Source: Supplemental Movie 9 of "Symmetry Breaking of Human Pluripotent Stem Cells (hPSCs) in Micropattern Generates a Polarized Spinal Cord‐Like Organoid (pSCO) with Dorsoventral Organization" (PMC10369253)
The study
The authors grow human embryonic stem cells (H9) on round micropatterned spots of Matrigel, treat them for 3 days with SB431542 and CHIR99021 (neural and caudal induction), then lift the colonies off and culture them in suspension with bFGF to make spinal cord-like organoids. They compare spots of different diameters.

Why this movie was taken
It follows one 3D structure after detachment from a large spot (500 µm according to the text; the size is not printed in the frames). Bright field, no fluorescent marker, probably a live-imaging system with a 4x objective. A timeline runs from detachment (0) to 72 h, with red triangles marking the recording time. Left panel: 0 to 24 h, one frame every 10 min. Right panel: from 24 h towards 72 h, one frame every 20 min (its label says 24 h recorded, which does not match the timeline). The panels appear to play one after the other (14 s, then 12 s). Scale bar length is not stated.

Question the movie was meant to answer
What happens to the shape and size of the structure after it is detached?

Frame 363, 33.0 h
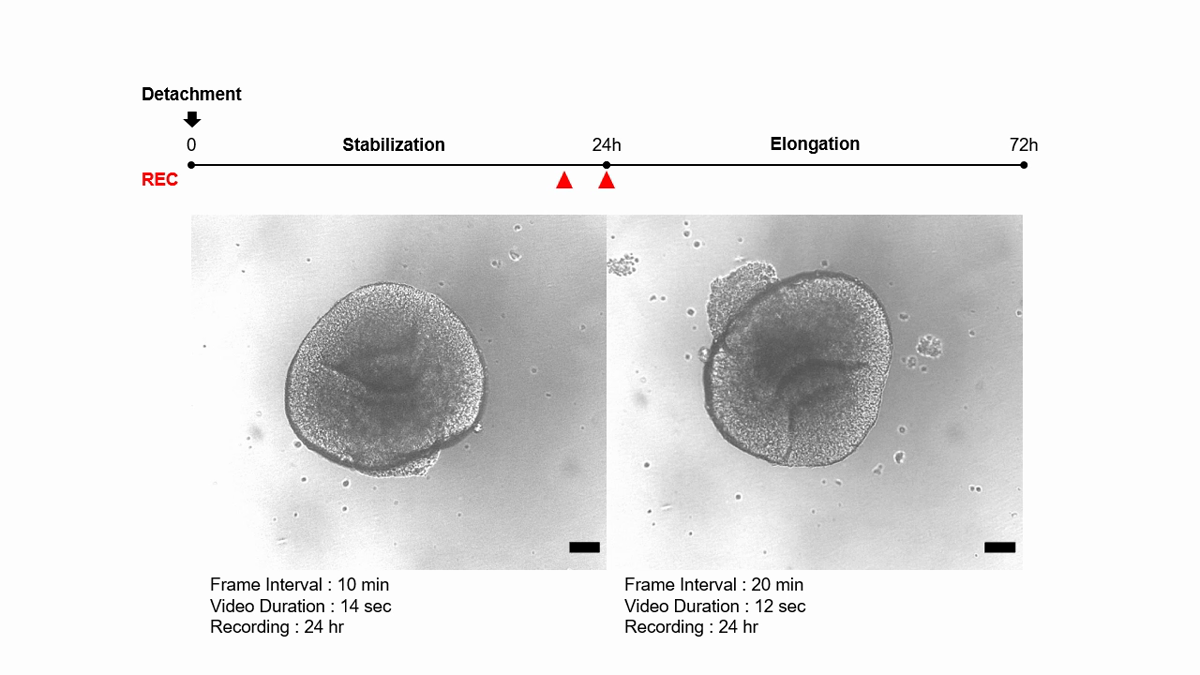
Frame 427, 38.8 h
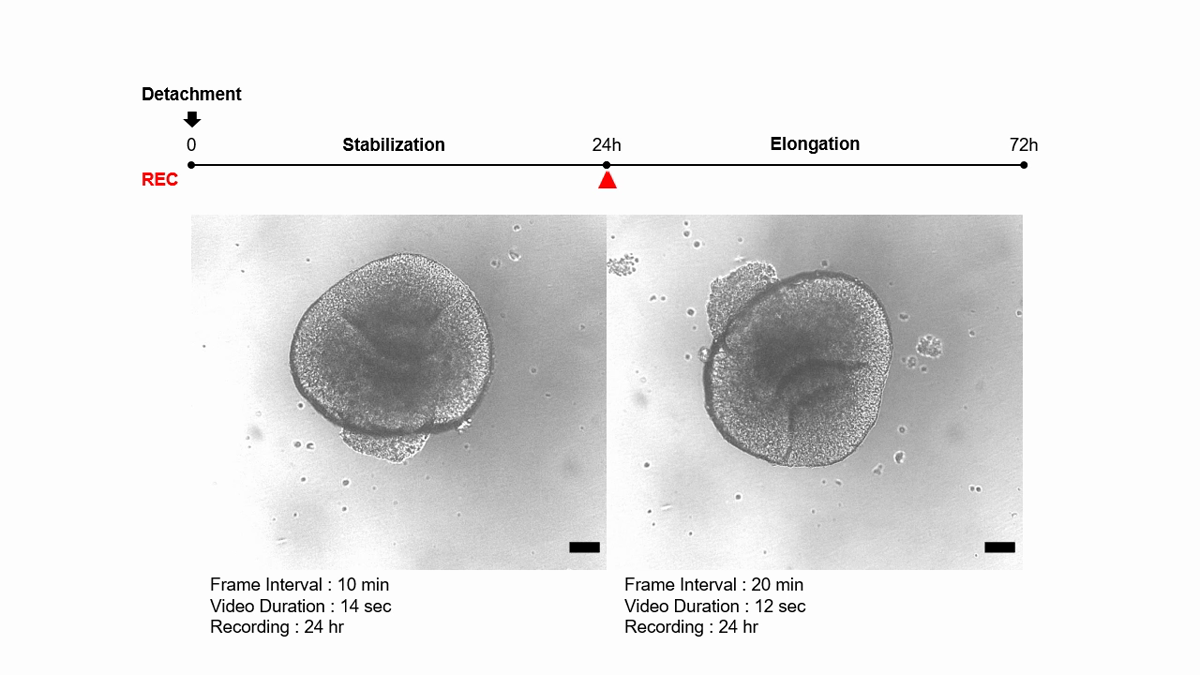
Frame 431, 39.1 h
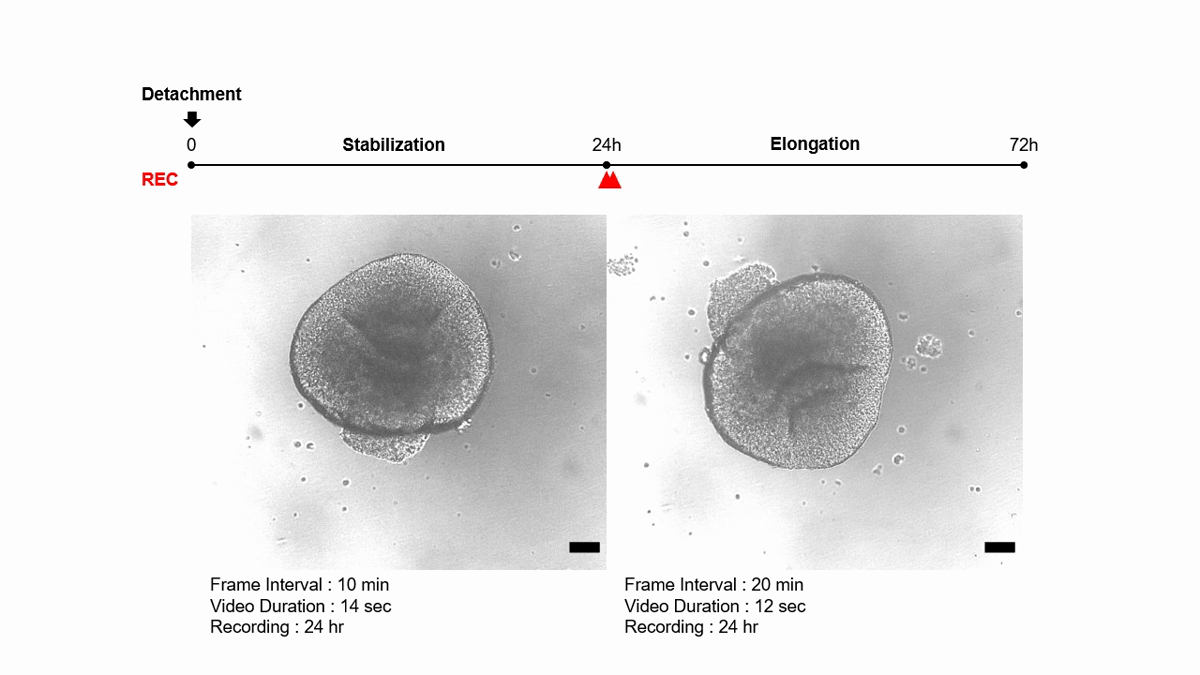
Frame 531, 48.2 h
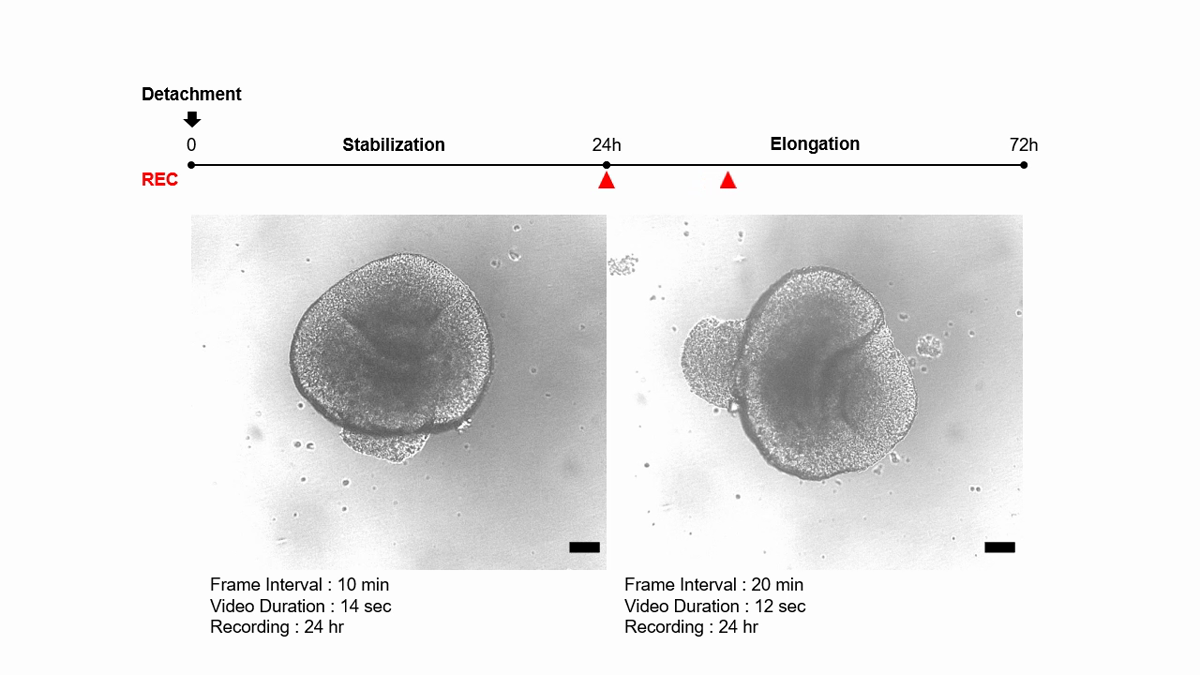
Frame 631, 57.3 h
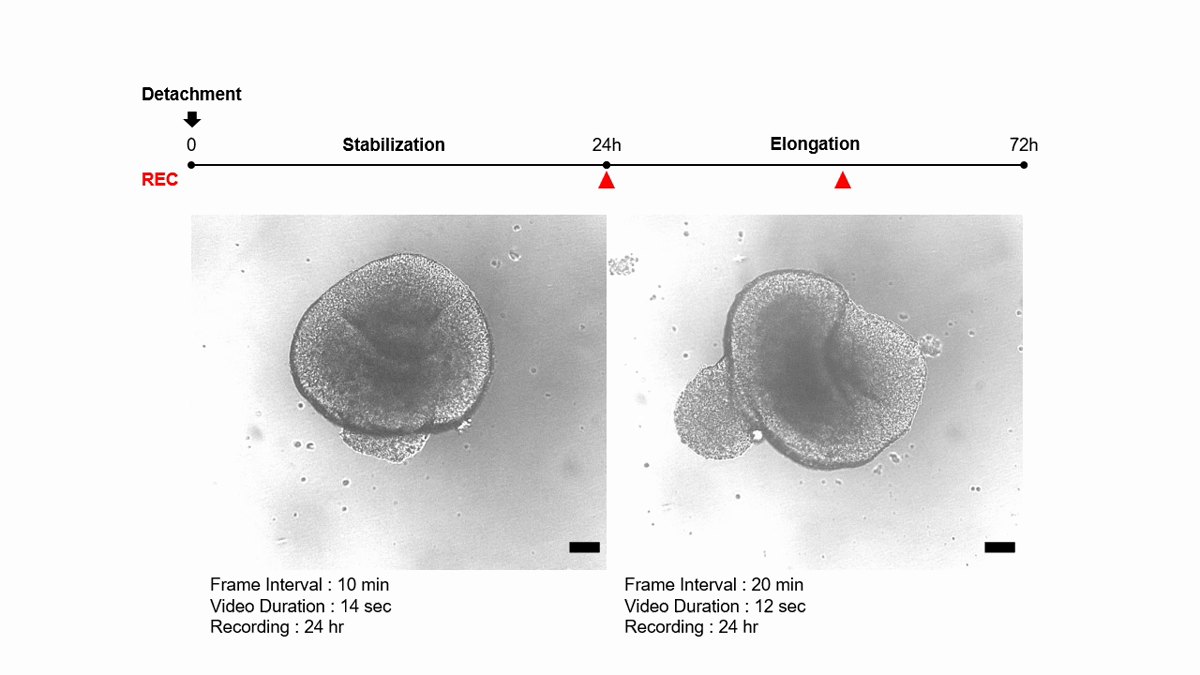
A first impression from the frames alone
The lobe turns from an irregular flap into a stalked ball yet stays evenly pale, without rim, creases or dense core. The lobe rounds up and acquires a neck while the adjacent body develops a dense core and thick rim. Rounding with a persistent constriction, rather than reabsorption, is what partial sorting of two tissues with different cohesion or interfacial tension would produce. A thin single-type flap that rounds by its own tension is the simpler alternative. The contrast in texture and the neck are seen; sorting is established for aggregates of unlike cells but only a guess here.

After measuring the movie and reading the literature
Lobe rounding is the paper's reported base extension
In the one detached large structure filmed, a flap that emerges from beneath the body rounds into a broad-based knob with a shallow waist and darkens as it does so; the authors already report it as the extension growing from the structure's base, and whether tissue sorting shapes it was not tested.

This rests on one lobe in one structure, and the tests that would decide its mechanism (recombination, cadherin staining, tension) cannot be run on a bright-field movie.

When a large colony of neurally induced human stem cells is lifted off its spot, a flap slides out from under the body's rim at about 20 h on the printed timeline. It is angular and ragged at first. Over the next two days it becomes a smooth, rounded knob. Its segmented exposed part goes from eccentricity 0.94 to 0.69 and its exposed area rises about 4.5-fold, while the body's area hardly changes. Emergence from beneath the body and partial early masks account for some of that rise, so it does not measure growth.

Two parts of the first reader's description need correcting. 'Stalked' is too strong: in the 4 of 15 frames where it could be measured the waist was 0.98 to 0.90 of the ball's width, and the contact stays broad, though it does narrow slightly late. 'Evenly pale' is partly illumination. After correction the lobe darkens from 0.84 to 0.72 of background and ends below the body's periphery at 0.78, with a darker middle than edge. It was more even than the body in mid-movie but not at the end. It does lack the body's thick rim, creases and very dark core.

The paper accounts for the lobe. It states that a small extension grows from the bottom part of such structures and cites this movie. Figure 6C shows this very structure with arrows on the lobe, named as base-derived. At day 6 another 500 µm organoid has a PAX3-rich, DCX-poor extension beside a DCX-rich body. The marker difference is therefore shown, though not in this specimen at this time.

Whether sorting shapes the lobe cannot be told. In its favour, before detachment edge cells carry T and Slug, lack tight junctions and appear to have weaker N-cadherin than the centre, and related human neural progenitors do sort by adhesion when mixed. But the flap is already separate when it appears, so nothing is seen to sort, and a free sheet rounding under its own tension while growing would look the same. In the other bright-field movies, a flap on one attached colony rounds into a knob with a waist, with debris on it, and one smaller detached structure rounds its base without such a ball.

The useful test is to cut lobes off and recombine them with bodies and other lobes, staining N-cadherin and T at 24-72 h. As it stands this is a reported structure with an untested mechanical reading, and of low novelty.

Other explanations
The rivals can act together, so the figures do not sum to one.
1) Sorting or high interfacial tension between two tissues keeps the lobe apart (about 0.2 as a main contributor). For: before detachment T-positive edge cells have lost tight junctions and express Slug, and N-cadherin looks weaker at the edge than in the centre in one figure panel, read by eye (Fig. S1C); the boundary persists, with a slight late deepening of the waist. Against: the paper says the whole 3D structure is SOX2-positive and T later disappears; the lobe starts as a separate flap, so no sorting event is seen; two segregated tissues on a broad base give the same outline.
2) Active outgrowth of the Bd tissue, as in smaller organoids (about 0.5, compatible with the best explanation). For: exposed area rises about 4.5-fold; 350 µm organoids lengthen nearly threefold (Fig. 2A, n = 9). Against: part of the rise is emergence from under the body, rotation and the sliver masks, so growth is not isolated.
3) Slow or arrested rounding in stiff tissue without any tissue difference (about 0.2). For: the knob keeps a waist. Against: the waist should fade with time and in the last four measurable frames it deepened slightly; filming stops at 72 h.
4) Artefact (about 0.05 for the shape; likely for 'evenly pale'). For: the lobe lies in brighter illumination and the pale impression weakens on correction. Against: the outline change spans hundreds of frames and is in Fig. 6C too.

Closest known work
Nearest, opened: PMC10369253 (source). Same lobe, arrowed and named as the Bd extension. What is left as new: only a description of how its outline rounds and darkens between about 20 and 71 h, in one structure.
Opened: PMC7562945. Mixed mouse neural progenitors, and H9-derived rostral and caudal human ones, sort into enveloped, segregated or checkerboard aggregates. Same: adhesion-based sorting in related human cells, including a 'segregated' outcome. Differs: dissociated and remixed neural cells of different axial level, not base and apex of one intact structure.
Not opened, abstract openings only: PMC5537356 (Xenopus ectoderm-mesoderm separation; interfacial repulsion matters more than adhesion difference), PMC10866519 (gastruloid elongation fits cell crawling plus differential adhesion), PMC7387529 (spheroid fusion beyond the liquid-drop model).

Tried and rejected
Needed and not possible here: cutting and recombining lobes, cadherin and T staining at 20-72 h, surface-tension measurement, a second detached 500 µm structure. The first lobe segmentation returned nothing and the second cut off the panel top; both discarded. Body ray profiles in a check are invalid because the body covers its own background estimate; not used. The waist measure failed in 11 of 15 frames, so no full time course is claimed. A stray fragment that stuck on was rejected: the flap emerges continuously from under the rim. A crease near the site at frames 301-333 may be where the flap was tucked; not resolved. Movie 9's structure is about 195 px across at the start against a 29 px bar; if the bar is 100 µm, that is wider than 500 µm; not resolved.

